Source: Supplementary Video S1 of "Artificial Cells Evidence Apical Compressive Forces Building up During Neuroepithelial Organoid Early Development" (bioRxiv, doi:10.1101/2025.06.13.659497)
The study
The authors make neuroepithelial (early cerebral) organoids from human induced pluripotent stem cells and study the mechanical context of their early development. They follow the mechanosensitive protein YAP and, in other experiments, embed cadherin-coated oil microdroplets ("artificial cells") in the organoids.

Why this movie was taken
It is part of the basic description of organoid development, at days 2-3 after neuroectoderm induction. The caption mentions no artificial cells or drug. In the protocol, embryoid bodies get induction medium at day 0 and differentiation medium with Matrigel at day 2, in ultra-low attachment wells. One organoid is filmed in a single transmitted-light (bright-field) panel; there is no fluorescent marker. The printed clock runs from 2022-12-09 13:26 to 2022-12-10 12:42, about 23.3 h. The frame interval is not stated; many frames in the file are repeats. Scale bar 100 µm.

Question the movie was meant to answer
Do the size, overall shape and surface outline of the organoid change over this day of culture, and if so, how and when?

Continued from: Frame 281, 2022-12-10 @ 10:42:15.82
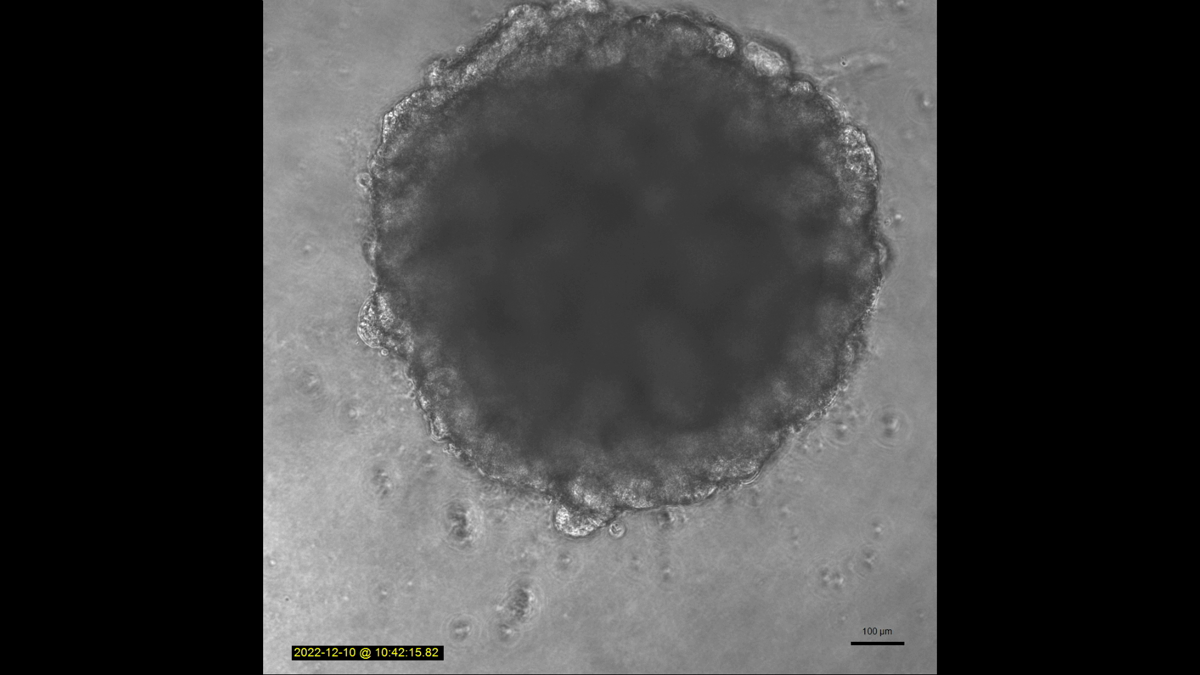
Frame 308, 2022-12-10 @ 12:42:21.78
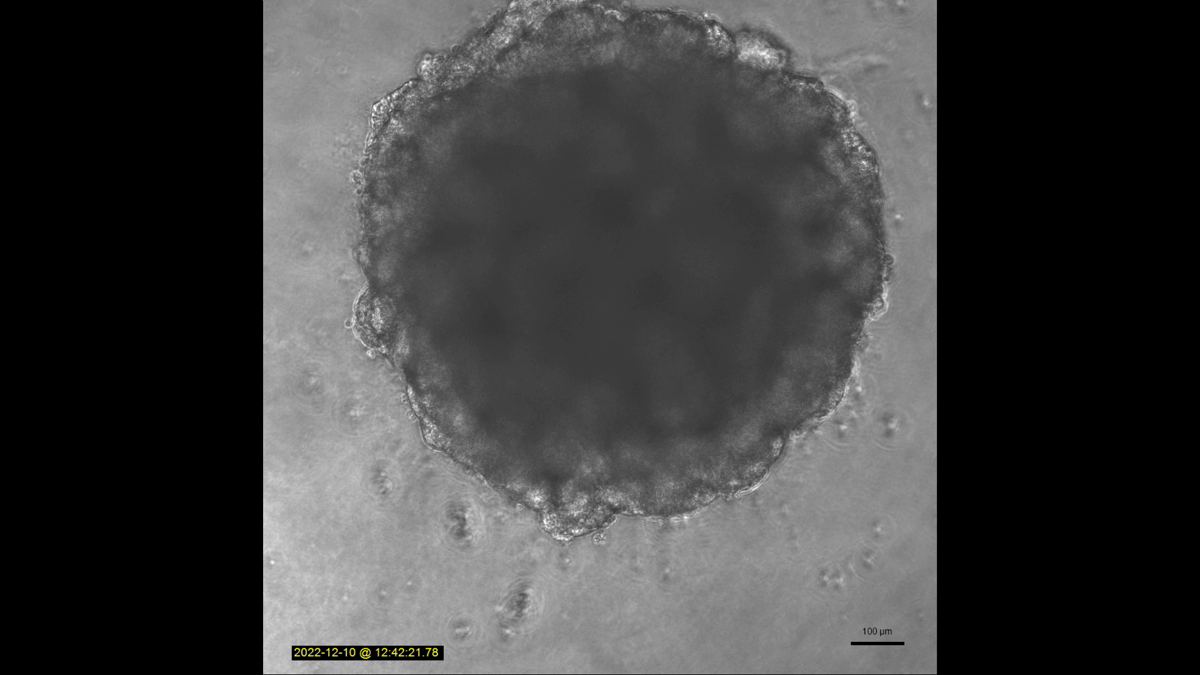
The organoid ends the day still expanding, with adherent clumps on its surface settling into the rim. Its body widens from about 955-965 to 980-990 µm, about as fast as before. It turns only a degree or two, so rotation explains little of the remodelling.

Along the lower flank, a beaded row of rounded cells gives way to a smooth, continuous edge, mostly from 11:42. The lower clump broadens into a low mound, further weakening the case for extrusion, and the first knob, still domed at 11:12, flattens under a smooth outer contour. Cohesive cells are probably spreading over the growing tissue. On the opposite lower flank, notches sharpen between shallow arcs, so smoothing is still only local.

Over the 23 h, diameter rises about 28%, roughly a doubling of volume if spherical. One round of division with cell growth could account for that, though flattening or fluid uptake may contribute. The near-spherical form persists, and a layered neuroepithelium remains unproven.

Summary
The organoid is a cohesive ball of iPSC-derived cells, probably rounded by cadherin adhesion and cortical tension, as in other such aggregates, and enlarged by cell growth and division. At 13:26 it is compact, about 765 µm across, with a ragged coat of small cells and clumps. Within the first hour this coat begins to gather into knobs, and lobes follow by 17:41. The body expands throughout, slowly at first (about 785 µm by 17:41) and then faster, to about 808 µm by 20:41, 868 µm by 02:41 and 980-990 µm by 12:42. Some stretches of rim smooth by 23:41, the upper rim lobes again between 03:11 and 07:42, then gaps partly fill in, as cohesive cells probably spread over the growing tissue. The margin lets more light through, mainly between 20:41 and 02:41, and the pale band widens most along the lower edge, which fits outer cells organising into an epithelium. No layering, lumen or mitosis is resolved. The organoid also drifts, turns 17° one way between 20:41 and 02:41, then turns back about 7° by 05:42, so the turning is probably passive.

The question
Yes for size: diameter rises about 28%, by under 3% until 17:41 and steadily afterward (compare 13:26, 17:41, 23:41 and 12:42). Overall shape stays near-spherical. The outline changes throughout, from a ragged coat to scallops (17:41), a mix of longer arcs and scallops (23:41), broad lobes (07:42), and finally a more continuous but still uneven rim (12:42). The movie answers clearly that size and outline change, but only partly how: volume roughly doubles only if the body stays spherical, since depth is unseen and the top finally leaves view. It cannot identify neuroepithelial budding. Another organoid in this study's day 3-5 movie shows, in the same kind of image, a radially striped rim and distinct rounded buds; neither is visible here. One organoid gives no measure of variation.

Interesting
1. Growth starts slowly and speeds up, with no true pause: diameter rises about 0.7% per hour until 17:41, 1% until 20:41 and 1.2% after. The tissue may be recovering from transfer or responding to fresh medium and Matrigel; progressive flattening could mimic the acceleration. In other brain organoids with Matrigel, volume rose fourfold over four days (PMC12390842), slower on average than the doubling implied here, so flattening or fluid uptake deserves a test. High confidence in the slow start, low in the cause. Filming several organoids in 3D with a division reporter, with and without Matrigel, would test this.

2. One flank knob changes form repeatedly (stalked at 16:11, broad-based by 17:11, domed at 20:41, low at 02:41, domed from 03:56 to 11:12, flattened at 12:42). It could be living cells alternately rounding and spreading, or a blister filling and collapsing. Its low phase near 02:41 coincides with the furthest turn and its return with the turn back, so viewing angle may explain that cycle; the final flattening occurs with almost no turning. High confidence in the profile changes, low in the mechanism. Membrane and death markers in 3D, with myosin inhibition, would separate these.

3. The pale margin divides into rounded patches separated by darker gaps, clearest from 07:42. Over most of the rim the band widens roughly in step with the body, but along the lower edge it widens more. Peripheral clearing marks the start of neuroepithelium formation in other organoids (PMC10646563), so these could be early neuroepithelial domains, or merely thinner, lobed tissue. Low to moderate confidence. Sections stained for N-cadherin, ZO-1, SOX2 and PAX6 at matched times would decide.

